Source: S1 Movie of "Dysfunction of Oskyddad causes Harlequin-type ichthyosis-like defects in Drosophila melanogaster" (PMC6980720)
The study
The authors test what osy does in the fruit fly cuticle, the extracellular coat made by the epidermis, using mutants, RNAi knock-down, dye penetration tests, microscopy and chemical analysis of surface lipids.

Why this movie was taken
It follows osyΔMiM18 animals around and after hatching. This allele carries a 4 bp insertion that shifts the reading frame and truncates the protein. Eggs from an overnight lay were dechorionated with bleach, brushed onto a fresh agar plate and left to develop to larvae, uncovered in air. A companion movie films such larvae under halocarbon oil. There is one panel, apparently transmitted light, with no fluorescent marker described; the colours are not reporters. The eggs may differ in age, and no wild-type control is identified in the view. The coloured shapes at the right edge are not explained. No clock or scale bar is visible, and the frame interval is not stated; many frames are duplicates.

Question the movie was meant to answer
How do freshly hatched osy mutant larvae fare on agar in open air?

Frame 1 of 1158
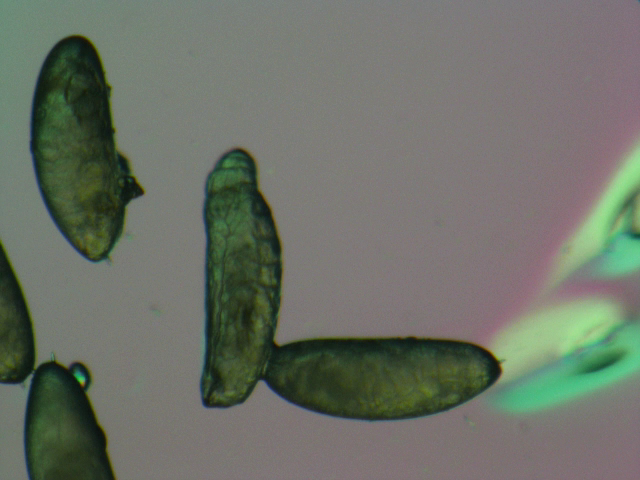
These are late *Drosophila* embryos, and the barrier being tested is the larval cuticle. Bleach has removed the chorion, but the vitelline membrane, with its waxy layer, normally still limits water loss from each embryo. Beneath it the epidermis has secreted chitin-protein cuticle capped by a thin envelope with surface lipids. At hatching the larva tears the vitelline membrane and crawls out, and that cuticle alone must then hold water in a tiny body with a large surface for its volume. ABC transporters of this family are thought to export lipids or other hydrophobic material; whether osy helps build the barrier is the question here, so exposure to air is the challenge.

Most animals are still enclosed: the upper and horizontal ones keep smooth, taut ovoid outlines, with tissue texture inside suggesting advanced embryos. The central animal is further along. Its narrow, ringed front end projects beyond broader shoulders, and its body is segmented and creased, with a blunt, angular rear. It is probably partway out of its vitelline membrane, or just free of it. The creases could be folded membrane, normal segmental furrows or early shrinkage; one frame cannot separate these, nor show whether it is moving.

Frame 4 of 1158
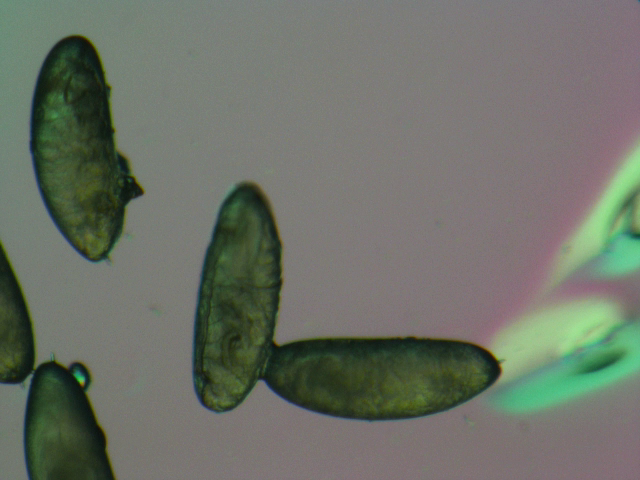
The central larva is alive and contracting its body-wall muscles. It has pulled in its narrow, ringed front end and become shorter and broader, with most of the change complete by frame 3 and only a small adjustment at the tip afterwards. As the front withdrew, the angular rear filled out and rounded, which fits body fluid shifting backward as the muscles squeeze a closed, fluid-filled body. Shortening with widening is a change of shape and does not suggest water loss, so the earlier creasing is unlikely to have been mainly shrinkage.

The smooth ovoid outline suggests that the larva is still at least partly wrapped in its vitelline membrane, its head having pushed forward and then drawn back, probably as part of hatching movements. A contraction by an already free larva remains possible. Fine dark lines along the flank and side branches are probably gas-filled tracheae, expected of a larva ready to hatch. The neighbouring animals show no clear change.

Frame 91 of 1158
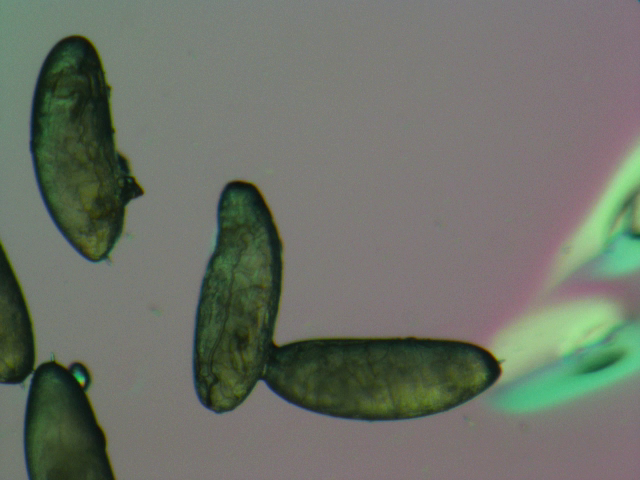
The central larva repeatedly pulls its front back and pushes it out again, probably trying to hatch or to crawl while its rear is held. It withdraws at about frames 11, 25, 37 and 51, then stays shortened from 63 until about 89, each time losing up to roughly a tenth of its length and broadening. The front has now started out again as a narrower, bent lobe with an indented flank. The rear does not move, so body-wall contractions are driving fluid back and forth rather than moving the whole animal.

Each retreat uncovers a thin film that stays where the head was. It is plain up to about frame 51 and weaker by 77. It is probably torn vitelline membrane, but fluid or residue left on the agar would also lie still and could fade as it dries. The dark tracheal trunk shifts from the flank toward the middle, suggesting that the larva rolls.

The horizontal animal is alive inside its membrane: its tissue draws back from the end touching the larva at about 67, leaving a clear pocket under an unchanged outline, and soon refills it. Faint dark lines across it could be tracheae or segment folds. The upper animal's tissue also shifts. None shows sustained shrinkage yet.

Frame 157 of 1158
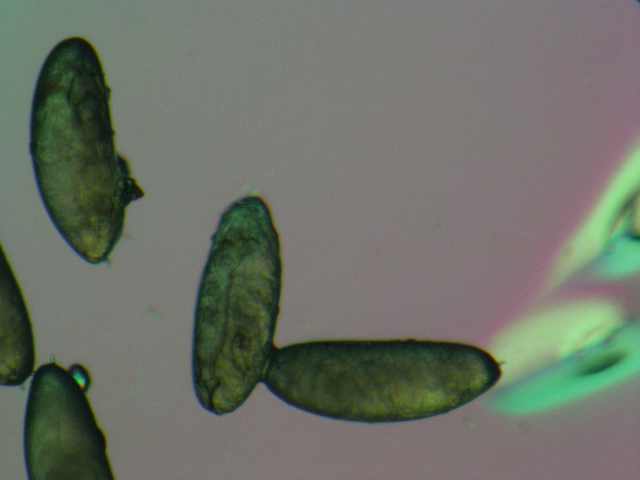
The central larva keeps cycling between pushing forward and pulling back, but it gains no ground. Its front withdraws at about frames 97 and 107–109, then stays back from 121 to about 137, with extensions near 103, 115 and 141 between. After 141 it retreats again, with oblique folds across the head end at 147, and has stayed mostly short since, starting to ease out only now. The rear stays in place throughout, so the muscles are probably pumping fluid inside a body whose tail is held by membrane, agar or its neighbour.

Thin film reappears beyond the head when it retreats, but it is fainter than in the first withdrawals. Membrane flattening onto the agar, or a fluid trace drying, could both do this. The tracheal trunk keeps nearly the same lengthwise course, so the larva is rolling less than before.

In the horizontal animal, the faint dark lines seen earlier have faded. Gas filling should persist, so movement or rolling inside its membrane is the better explanation. The upper animal's internal texture also keeps shifting while its outline holds. The central larva's trunk remains full, so there is still no clear sign of water loss.

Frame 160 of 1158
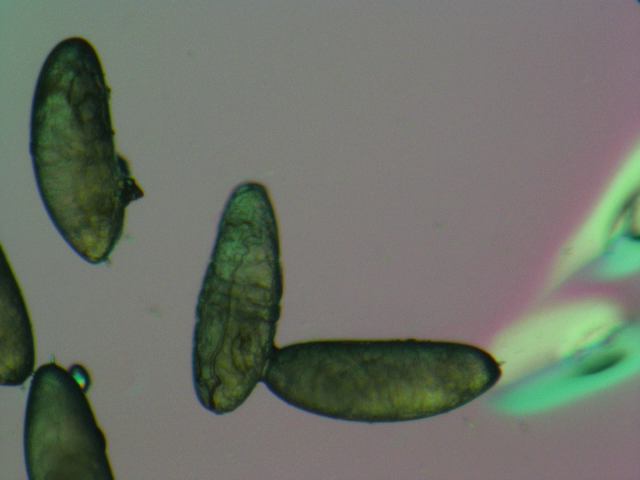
The central larva starts another forward push, and a band of contraction appears to travel backward along its body as it does so. Transverse furrows gather just behind the front third by frame 159, then lie near mid-body in frame 160, while the segments ahead of them lengthen and narrow and the head reaches over the place where the wisp of film lay. The forked tracheae at the rear barely move, so that end still acts as an anchor.

Muscles contracting in successive segments probably fold the cuticle there and squeeze body fluid forward into the relaxed front. Alternatively, the furrows and notched flanks mark the torn edge of the vitelline membrane, bunching as the front slides through; both could contribute, and two steps cannot separate them. The furrows form quickly with lengthening, so they are better explained by movement than by drying. The neighbouring embryos keep their outlines, with only slight internal shifts in the upper one.

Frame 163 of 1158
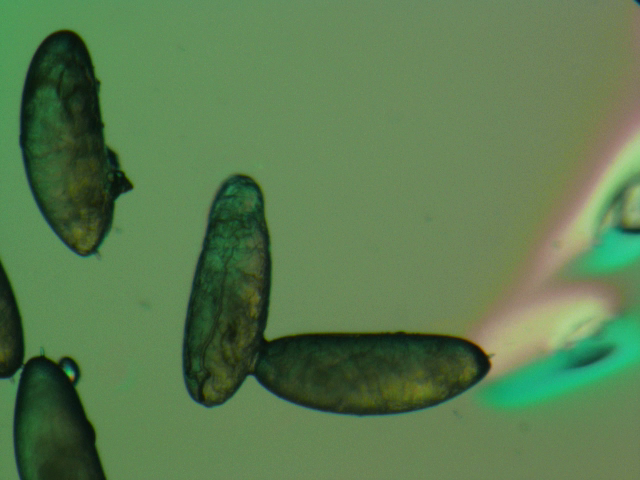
The contraction in the central larva has passed and its body wall has relaxed, while the front stays extended. The mid-body furrows and notched flanks of frame 160 have largely smoothed out, yet length and width are almost unchanged. Folds that vanish this fast fit segmental muscle contraction better than a bunched membrane edge, and they also argue against drying, which should leave lasting creases. Body fluid has probably evened out along the trunk, holding the front out by internal pressure.

Fine tracheal branches now show across the front half, probably because the flattened body wall no longer hides them, although the lighting has also changed. A slight step remains behind the head, which could be the torn membrane edge or simply a boundary between segments. All the animals are displaced together, so the larva has not crawled.

The upper animal's internal texture shifts again within a steady outline, probably from movement inside its membrane. There is still no clear collapse.

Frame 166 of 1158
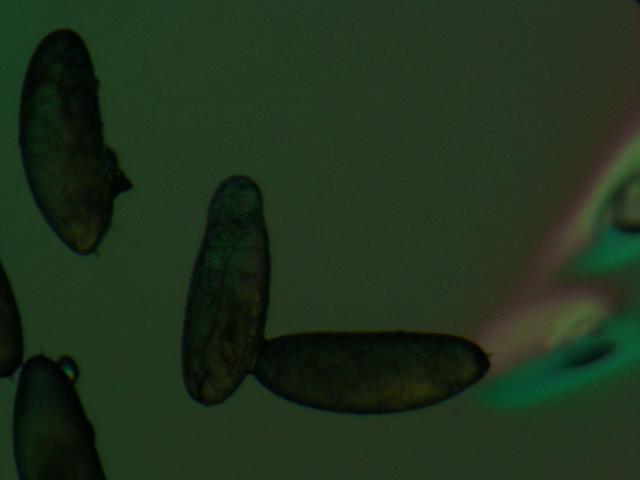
The central larva holds its extended posture, with no new push or withdrawal. Its length, trunk width and rear anchor are nearly unchanged, and the main trachea keeps its lengthwise course to the fork at the rear. The whole scene dims together, so the darker tissue and fainter tracheal branches do not indicate a loss of tracheal gas or a change in the body.

The one possible change is at the front, where the step behind the head looks slightly sharper and sets off a rounded lobe from the broader trunk. The larva may be tensing a segment boundary, or the torn vitelline membrane may be gripping it there like a collar. The change is too small to decide between them.

A full trunk without new lasting folds suggests that body fluid is still retained. The neighbours also keep their taut outlines, so this brief pause shows neither completed hatching nor drying.

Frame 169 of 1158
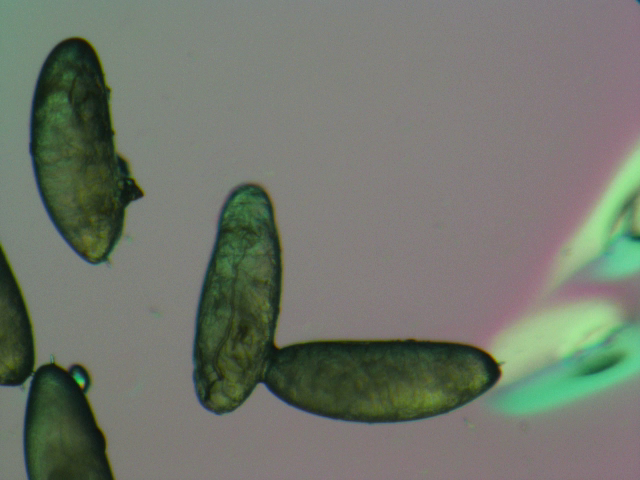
The central larva stays extended but eases the step behind its head, so the rounded lobe of frame 166 becomes a smoother taper by frame 169. Its length and trunk width barely change, so this looks like a local adjustment of the front segments rather than a new push or withdrawal. Relaxing muscles at a segment boundary would do this as body fluid evens out the contour. A rigid membrane collar should have kept its notch, so that explanation is weakened, although a loose edge could have slid or flattened.

With the light restored, the main trachea and its fine branches are clear again, which supports the view that they had kept their gas. A small notch now shows on the rear flank, perhaps a fold in the wrapping or cuticle; it is too slight to call drying.

The upper animal's internal texture shifts again within a steady outline. The whole scene is displaced together, so no animal has crawled, and none shows collapse.

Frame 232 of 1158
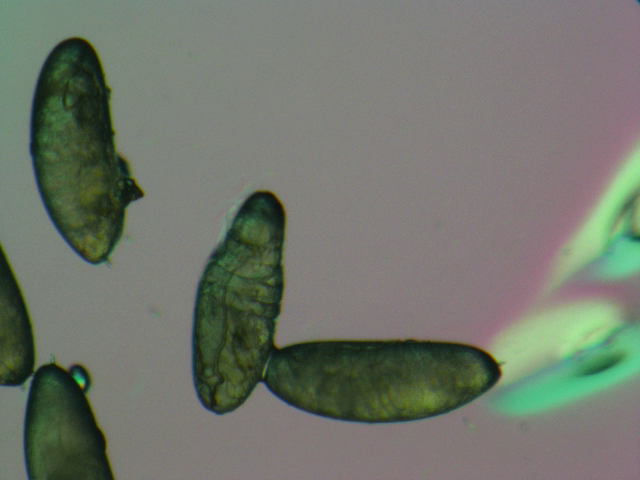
The central larva resumes its push-and-withdraw cycle, now with deeper strokes and sideways bending. It pulls back at about frames 175 and 189, extends fully by 197, then makes a deep withdrawal at 205–207 with the head bent toward the furrowed flank. It extends again through 215–225 and withdraws as deeply at 229–231; it is only beginning to ease out now. The deepest strokes change its length by about 15 per cent. Furrows crowd onto the inner side of the bend, as expected if muscles there shorten more than those opposite. They flatten with each extension, so they still reflect movement rather than drying.

Each retreat exposes thin, now faint film beside the head, on the flank opposite the furrows. It meets the body at a distinct shoulder, so a torn vitelline membrane edge gripping that side becomes more likely again, after I had weakened the collar idea. The notched flank may already be bare, while the smoother rear may remain sheathed.

The rear and its forked tracheae stay in place, so hatching gains no clear ground. The trunk remains full, and the upper animal again shifts inside a steady outline.

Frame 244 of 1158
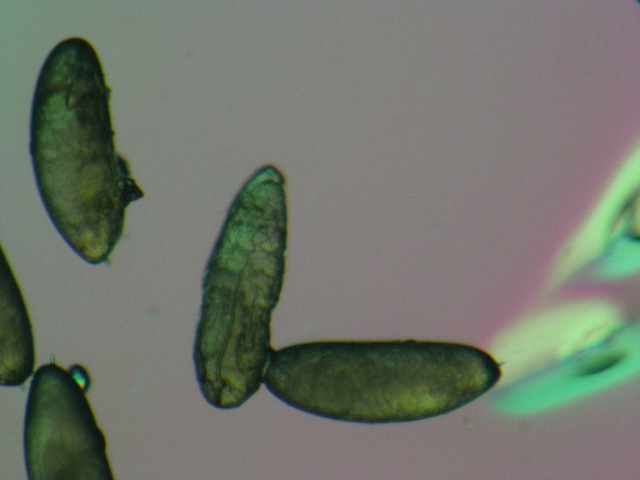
The central larva pushes out, and for the first time its tail lifts forward as well. It extends by frame 235 and holds that reach to about 241 while its front narrows and bends slightly; it then reaches further by 243–244. The furrows crowded on one flank at 232 open and the tracheal trunk straightens with the body. Segmental muscles probably release the bend while others squeeze body fluid forward. Two transverse folds cross just behind the head at 236–237 and are gone by 240, so they were transient contraction folds, not drying creases.

The film shows again beside the bent front and is covered at full reach, so the head is refilling the same loose pocket. I had treated this membrane as torn, but it may instead still cover the head; the pale crescent at the tip could be membrane or mouthparts.

The rear flank notches at 240–241, then by 243 the tail end and its forked tracheae have moved forward by about 6 per cent of body length, returning part of the way at once. A rear contraction of this kind begins the forward crawling wave in free larvae, and no shell is visible in the place it left. The tail is therefore less firmly held than it seemed, although a clear, close-fitting membrane could be missed. The trunk remains full, and the neighbours hold their outlines.

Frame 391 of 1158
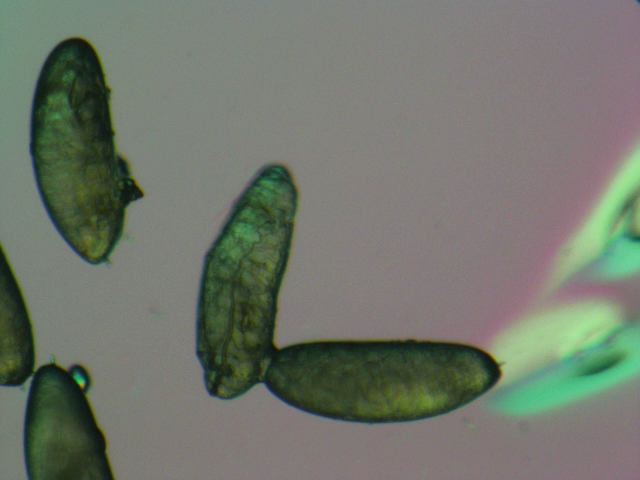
The central larva passes from vigorous pumping to holding itself extended with its tail drawn in. It withdraws its front at about frames 249, 257, 265–271 and, most deeply, 293, when it has a blunt, transversely folded head end. Between these strokes its tail is pulled forward at about 251, 261 and 281 and slides back each time. From about 300 the front stays out. Bands cross the rear half at 337–349 as the tail is pulled in by up to 8 per cent of body length; this time it stays about 4 per cent forward, with a shouldered flank, through 391. Such rear contractions usually begin a forward crawling wave, yet the front reaches only slightly further than before, so net advance is small and the body mostly gathers itself in place.

No empty shell is visible where the tail withdraws, so my view that the rear remains sheathed is weakened. The larva may already be free but held by the agar or its neighbour, or a thin membrane may follow its contours. The wisps near the head could then be shed membrane or traces on the agar.

The narrow tail is not early fluid loss on this evidence: the silhouette is no smaller than at the start of the interval, the trunk is full and the front folds smooth out. The upper animal still moves inside an unchanged outline.

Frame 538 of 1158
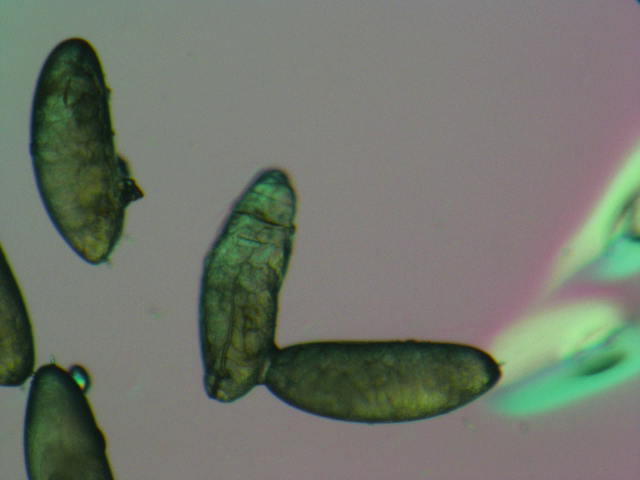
The central larva has stopped its push-and-withdraw cycle and is settling slowly, with a fold deepening behind its head. The front stays extended and eases back only slightly, the whole body shortening by less than one per cent. A faint transverse line behind the head, visible by about frame 440, deepens at each later step into a sharp crease notching the flank by 538, with shorter folds behind it. Earlier contraction folds came and went within a few frames; these persist and build.

Two processes could do this. Muscles holding a slow, sustained contraction would crumple the soft cuticle at a segment boundary. Falling body-fluid volume would lower the internal pressure that keeps thin cuticle taut, and would also weaken the hydraulic pushes. The movie does not yet favour water loss: trunk width is unchanged, the front third is if anything slightly broader, and the silhouette is about as large as at 391. Small movements also continue, so the muscles are still working.

The upper animal keeps shifting inside a steady outline, as expected if its vitelline membrane still holds water, although an unchanged outline cannot show that directly.

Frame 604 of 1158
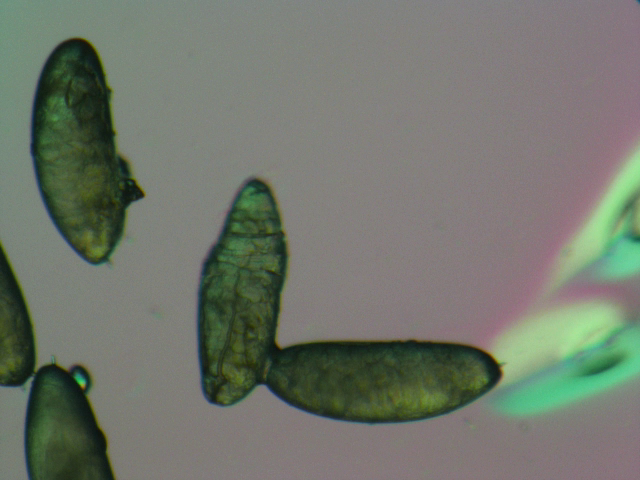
The central larva breaks its long quiet with a sudden contraction of its front segments, so its muscles and their nerve supply still work. Through frame 603 it only creeps, with the crease behind the head kept and the body changing very little. Then, within a frame, the head swings toward the opposite flank and pulls back, the body straightens and shortens by about 4 per cent, and the front narrows to a tapered cone. Drying would not act this fast, so muscles produced the new contour, and the narrowed front is not evidence of fluid loss.

The single oblique crease becomes straighter and less deep, joined by several transverse folds along neighbouring segments, as expected when longitudinal muscles of successive segments shorten together. Its partial opening shows that it was a fold that posture can change, not a fixed buckle. The tail has rounded out, probably because the front squeezed body fluid backward.

Only folds that persist after the muscles relax would establish net water loss. The upper animal shifts inside an unchanged outline, still apparently protected by its vitelline membrane.

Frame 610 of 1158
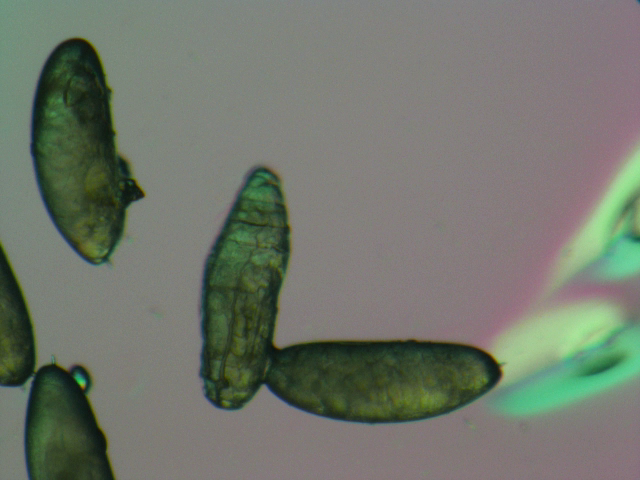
The central larva can still drive a coordinated push: from its shortened posture at frame 604–605 its rear segments contract, then its front lengthens and fills out. By frame 607 a constriction notches the flanks just ahead of the tail while the head reaches forward. By 608 a transverse line lies near mid-body, where it stays at 610. This order suggests a forward-travelling wave of muscle contraction, although the rear notches persist, so the wave is not cleanly resolved. The shouldered flank smooths into an even taper and the silhouette regains the size it had before the contraction, so the cone-like front was posture.

The crease behind the head fades during the push, then returns in the same place by 608. A fold that reopens there may mark slack cuticle bending at a segment boundary, as expected with reduced internal pressure, but repeated contraction would also do this. Small wrinkles now line the rear flank, probably as fluid moves forward. A second lengthwise line beside the main trachea suggests that the larva has rolled slightly. The tail gains no ground; it lets out backward by a few per cent of body length, so the push ends as a longer body in the same place.

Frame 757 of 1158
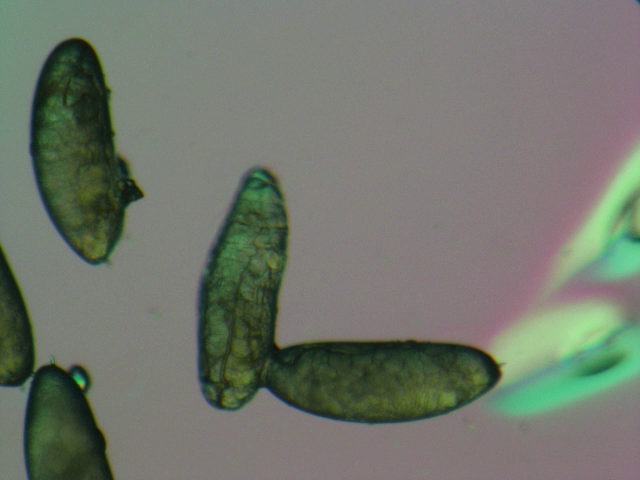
The central larva has stopped its pushes again and settles into a nearly fixed, extended posture. The mid-body line of frame 610 softens within a few frames and the rear-flank wrinkles smooth out partly, as expected when contracting segments relax and fluid evens out. Small movements continue, with slight shifts at about 659–663 and 713–725, so it is not yet inert. The crease behind the head stays at the same segment boundary throughout, becoming fainter only late. Its persistence fits slack cuticle and lowered internal pressure, but a sustained contraction is not excluded. The trunk and silhouette do not shrink, so substantial water loss is still not shown; weakening muscles could also explain the quiet.

The horizontal animal is clearly alive. At 635 its tissue draws back from the end touching the larva, leaving a clear pocket beneath an unchanged outline, and has refilled it by 647. By 757 dark branches, possibly tracheae, show near that end again. Its vitelline membrane therefore keeps its own shape while the animal moves inside, so a taut outline says little about the animal's own turgor.

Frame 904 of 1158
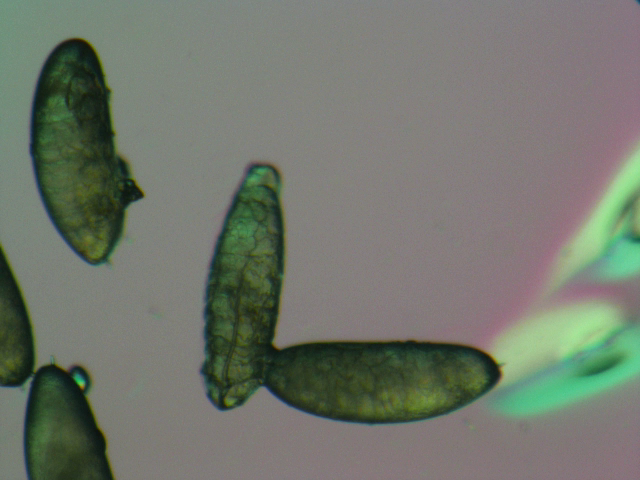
The central larva now shrinks and then stops moving, the best evidence so far that it is losing body water. Between frames 757 and about 800 its trunk narrows, by 4–9 per cent depending on the level by 831, and its silhouette falls by about 6 per cent, while its length grows only about 1 per cent. Squeezing a fixed volume of fluid should have lengthened it several times more, although rolling of a flattened body could also change the width seen from one side. The enclosed neighbours' outlines do not shrink over the same frames. The flank away from the neighbour becomes scalloped by 806, and the rounded tail collapses into a creased, angular point by 831. Both persist through 904, unlike earlier contraction folds. Falling internal pressure probably lets the cuticle buckle between segments.

The change is gradual, without a push or withdrawal, and the head reaches slightly further. Movement dwindles and after about 845 none can be told from the still background, apart from a very slow lengthening. The main trachea stays dark and gas-filled. The crease behind the head, which I linked to slack cuticle, has disappeared, so it was probably postural.

The contrast with the neighbours, whose tissue still shifts, fits greater water loss through exposed cuticle, but without a wild-type larva it does not show that osy is the cause.

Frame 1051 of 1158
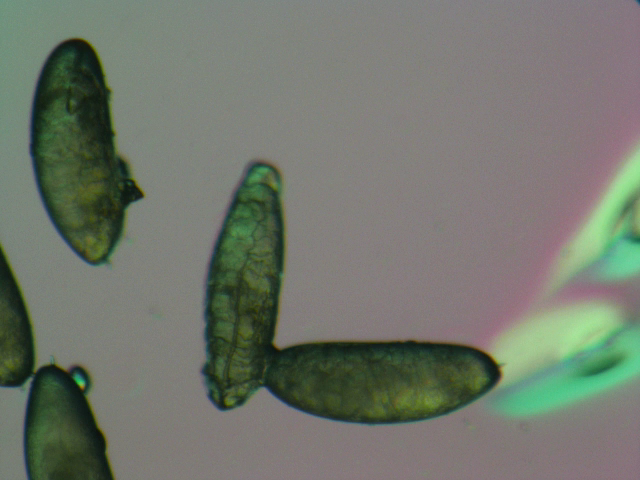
The central larva no longer moves, and its deflated shape persists. The creased, angular tail and scalloped flank of frame 904 remain through 1051, supporting lasting loss of turgor over a passing contraction. The trunk narrows no further; the body only lengthens by about 1 per cent, as slack or relaxing muscles would allow, so shrinkage has stalled. No movement can be told from the still background, whereas both neighbours move well above it in the same frames. Lower internal pressure would deprive the muscles of the fluid skeleton they push against, but exhaustion or death could also explain the stillness. The tracheae remain dark and gas-filled, which does not show that the larva is alive.

The upper animal is still active inside its unchanged outline. A dark, looped structure near its upper end, probably the mouthparts, repeatedly shifts and changes shape, while yellowish material, possibly yolk in the gut, redistributes. Its muscles therefore still work while the exposed larva lies still, consistent with protection by the vitelline membrane, though their ages may differ.

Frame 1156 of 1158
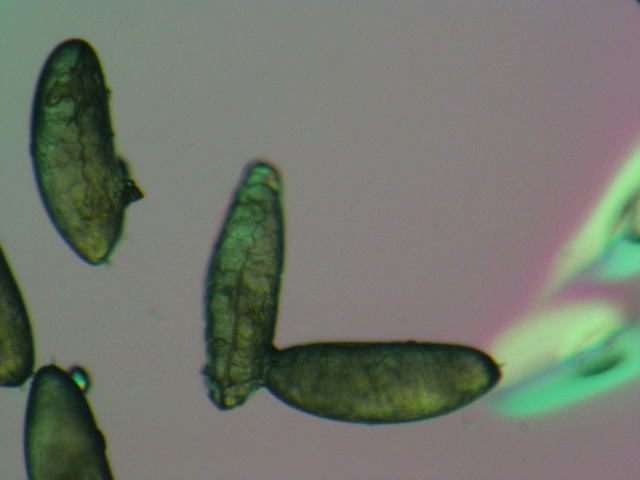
The central larva stays motionless and deflated to the end of the recording. Its creased, angular tail and scalloped flank persist without further narrowing, so lasting loss of turgor is well supported, though whether it is alive is not. Its tracheae remain dark, as gas-filled tubes can do even without muscle activity.

The upper animal probably fills its tracheae with gas. Fine dark branches appear at about frame 1135–1137, and by 1139–1141 a sinuous trunk with a branching network runs along most of its body, still present at 1156. At 1137 the animal lies much as it did shortly before, when no network showed, so sudden filling explains this better than rolling, although it also bends or turns by 1139. In other Drosophila embryos filling follows a contraction that bends the front, and the tubes turn dark because gas and liquid refract differently [PMC4736026]. The dark arch near its upper end was visible before the network and remains beside it, so it is a separate structure, probably the mouthparts.

The exposed larva has therefore failed while its enclosed neighbour still moves and matures toward hatching. That is consistent with a weak cuticle barrier, but without a wild-type larva this cannot be assigned to osy.

